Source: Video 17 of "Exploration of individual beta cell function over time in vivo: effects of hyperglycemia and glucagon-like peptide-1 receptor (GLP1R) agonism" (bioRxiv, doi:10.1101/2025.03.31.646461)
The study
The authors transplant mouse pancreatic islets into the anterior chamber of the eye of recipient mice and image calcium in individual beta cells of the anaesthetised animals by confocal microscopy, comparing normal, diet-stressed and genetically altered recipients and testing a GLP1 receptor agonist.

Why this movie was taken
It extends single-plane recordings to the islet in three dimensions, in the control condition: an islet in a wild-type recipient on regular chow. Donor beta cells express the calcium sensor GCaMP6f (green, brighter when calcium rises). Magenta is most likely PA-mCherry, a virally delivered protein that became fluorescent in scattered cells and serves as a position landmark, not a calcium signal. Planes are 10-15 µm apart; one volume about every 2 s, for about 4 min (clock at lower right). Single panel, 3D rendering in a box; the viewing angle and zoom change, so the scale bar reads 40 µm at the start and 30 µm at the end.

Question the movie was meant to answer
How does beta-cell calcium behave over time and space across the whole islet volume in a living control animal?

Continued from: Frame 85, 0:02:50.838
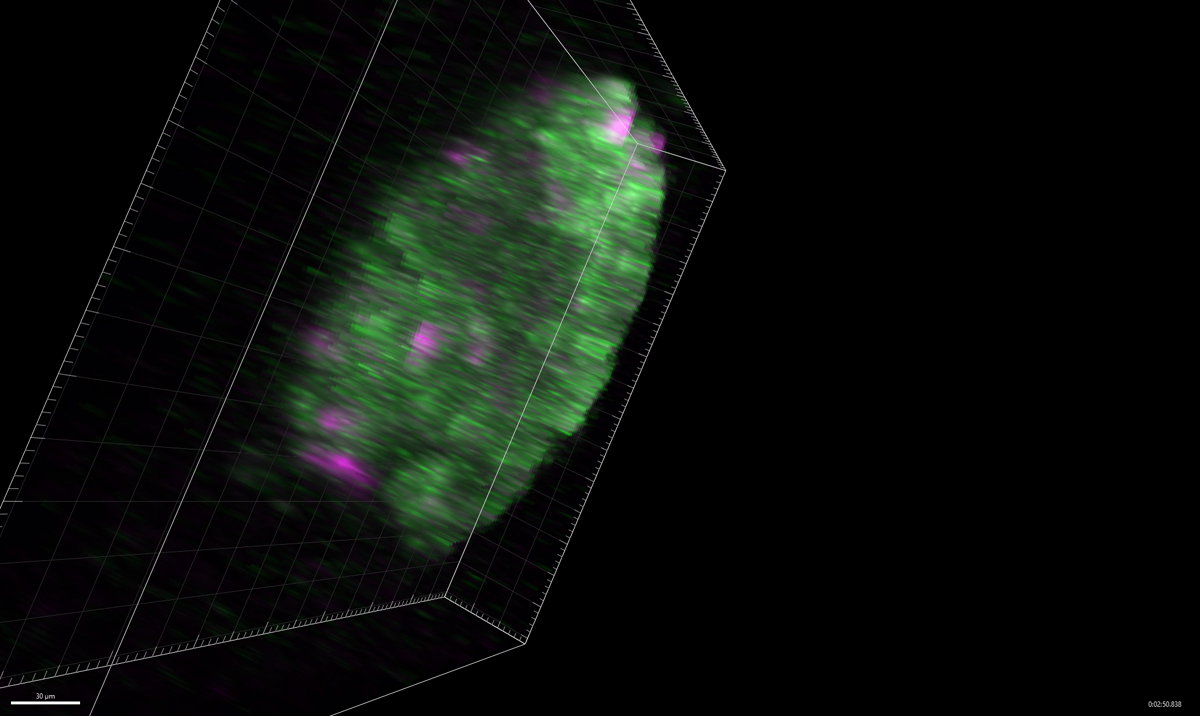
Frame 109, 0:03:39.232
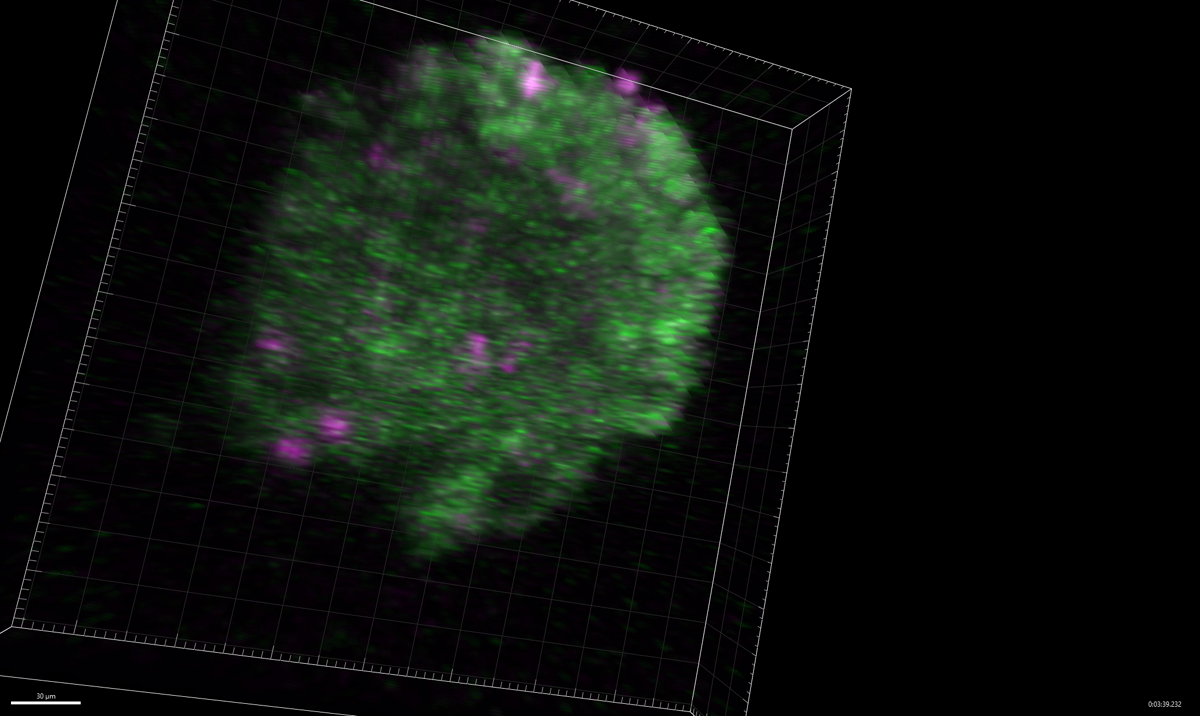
The beta cells are still bursting as one coupled network late in the recording, and a face-on view from the islet's other side shows the pacemaker as a broad sector. Three pulses start in it, at about 3:03, 3:17 and 3:33. In the last, after about 6 s of shared quiet, GCaMP6f jumps in a patch roughly 90 µm across, reaching from the rim at the paired landmarks inward to the central landmark, where it stops sharply. Most of the islet, including its small protruding lobe, is active 2 s later. By 3:37 the peak has moved to the opposite rim, and now mainly that rim and the lone-landmark end remain raised.

The starting site therefore includes the islet's edge but extends well inward. It probably holds dozens of cells that had already recruited one another through connexin 36, so 2 s sampling cannot name a first cell. Isolated mouse islets imaged in three dimensions also start their waves at the periphery [PMC11820133].

The starts are 14-16 s apart, and pulses seen from this side are equally strong, which argues against run-down. One sector between the starting edge and the lone landmark rises only about half as much as the most responsive tissue, and the core somewhat less than it, perhaps from weaker sensor expression, vessels or non-beta cells.

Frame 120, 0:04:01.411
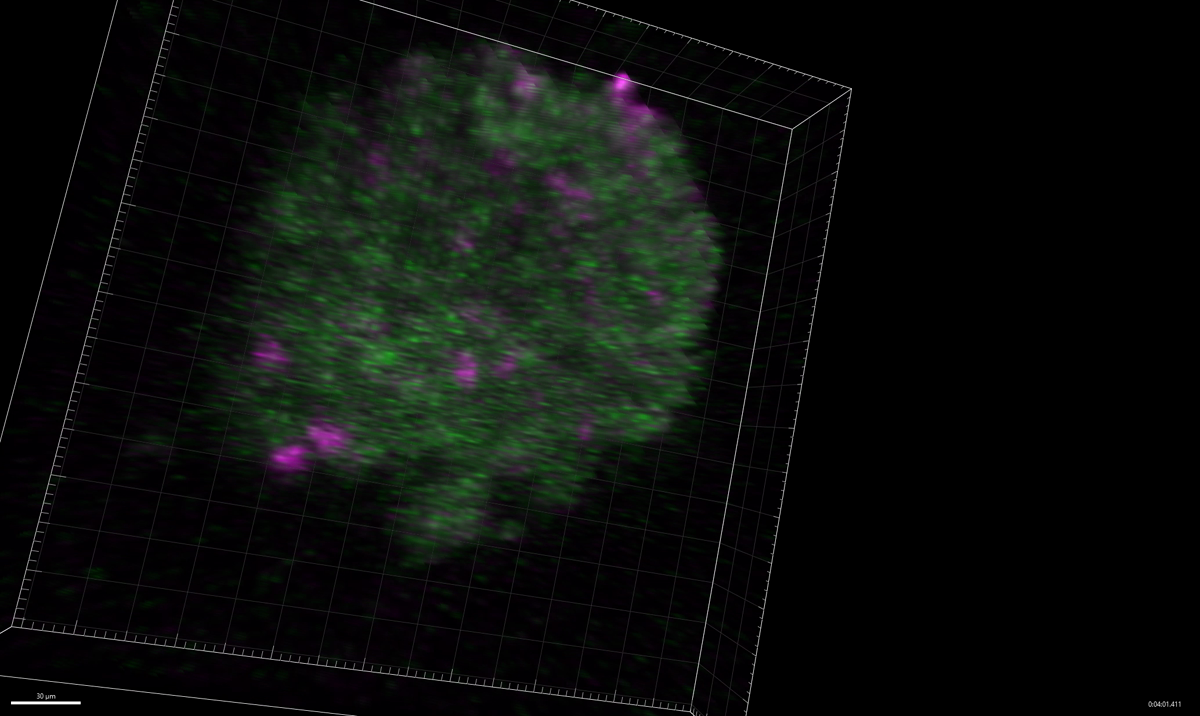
The beta cells fire one more coupled wave and finish the recording in shared quiet. After low calcium at about 3:43-3:49, GCaMP6f jumps at about 3:51 in the same sector between the paired and central landmarks, again with a sharp border. The small protruding lobe is already active this time and more than half the visible area has risen, so that volume probably caught the wave slightly later. Nearly the whole islet is active 2 s later. By 3:55 mainly the rim opposite remains high, and by 3:57-4:01 it too has faded.

The last two onsets are about 18 s apart, with no pulse between them, making this the longest gap so far against 12-17 s earlier. Part of the excess may be timing, because this wave was first sampled further along. The pause may also have lengthened through slower calcium or ER recovery, or slightly greater KATP opening, but ordinary variability is enough to explain it. The stable origin and nearly undiminished response suggest that excitability and probably connexin 36 coupling persist throughout this control islet.

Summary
The beta cells of this grafted islet work as one coupled network. When glucose metabolism closes enough KATP channels, cells depolarise, calcium enters, and GCaMP6f brightens. Probably through connexin 36, active cells then recruit their neighbours. The recording opens near the crest of a pulse, which has mostly faded by about 0:06; shared quiet follows until about 0:14. Fifteen more pulses follow, starting at about 0:16, 0:33, 0:50, 1:06, 1:20, 1:32, 1:48, 2:00, 2:16, 2:30, 2:46, 3:03, 3:17, 3:33 and 3:51. Calcium rises first on the side of the paired landmarks, fills most of the islet over the next 2-4 s, and stays high longest at the opposite rim. The final pulse is over by 4:01.

The starts are 12-18 s apart, with a mean near 15 s and no skipped beat. The shorter cycles and the longer last one are probably ordinary variation, part of it set by the 2 s sampling. About four pulses a minute, each lasting a few seconds in any one region, matches the fast oscillations ascribed to electrical bursting in other mouse islets [PMC8021717], although calcium cannot show the channels directly.

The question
For this one islet, the movie answers clearly at the level of regions. Calcium is rhythmic in time, and in space it travels as a wave from one edge sector through nearly all the visible volume. The contrast between quiet (0:10, 4:01) and late wave phase (0:53, 2:50) shows this, as do the repeated onsets. The edge-on views between about 1:48 and 2:34 indicate that the wave crosses the thickness too, though a slight tilt mixes depth with width.

For individual cells the answer is only partial: 2 s volumes, planes 10-15 µm apart, noise and projection hide single-cell timing and exact wave paths. One islet under anaesthesia, with no glucose reading, cannot establish what is typical. Another control graft from this study, imaged in a single plane, pulsed more slowly, about every 30-45 s.

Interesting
First, the starting sector, about 90 µm across when caught early and reaching from the rim inward, keeps its place for over 3 min. In isolated islets with slow oscillations, waves also begin at the periphery, but in just over half of them the wave direction changed substantially over time [PMC11820133]. The cells here could be more excitable or metabolically active, or receive blood first. I am confident of the region, not the cause. Faster imaging, labelled blood flow and local optogenetic silencing could separate these.

Second, the rhythm persists near 15 s, and pulses seen in the same view differ in peak by only about 10%, so there is no obvious run-down. Calcium-dependent potassium currents and ER refilling may set the pause. I am fairly sure of the period, but 4 min could miss slow modulation: the other control graft pulsed for over 4 min before a long pause and then a sustained rise. Longer recordings during a glucose clamp, with SERCA or potassium-channel blockers on isolated islets, would test this.

Third, one sector between the starting edge and the lone landmark, seen from the islet's other side, rises only about half as much as the most responsive tissue in each late pulse. The core rises nearly as much as its surroundings, so its dimness mostly reflects a weaker baseline signal. The weak sector could contain vessels, non-beta cells, poorly expressing cells or weakly coupled beta cells, or its signal may be diluted by depth and background. My confidence in a biological cause is low. Vessel dye, followed by insulin, glucagon, GCaMP and connexin 36 staining of the same graft, would help.

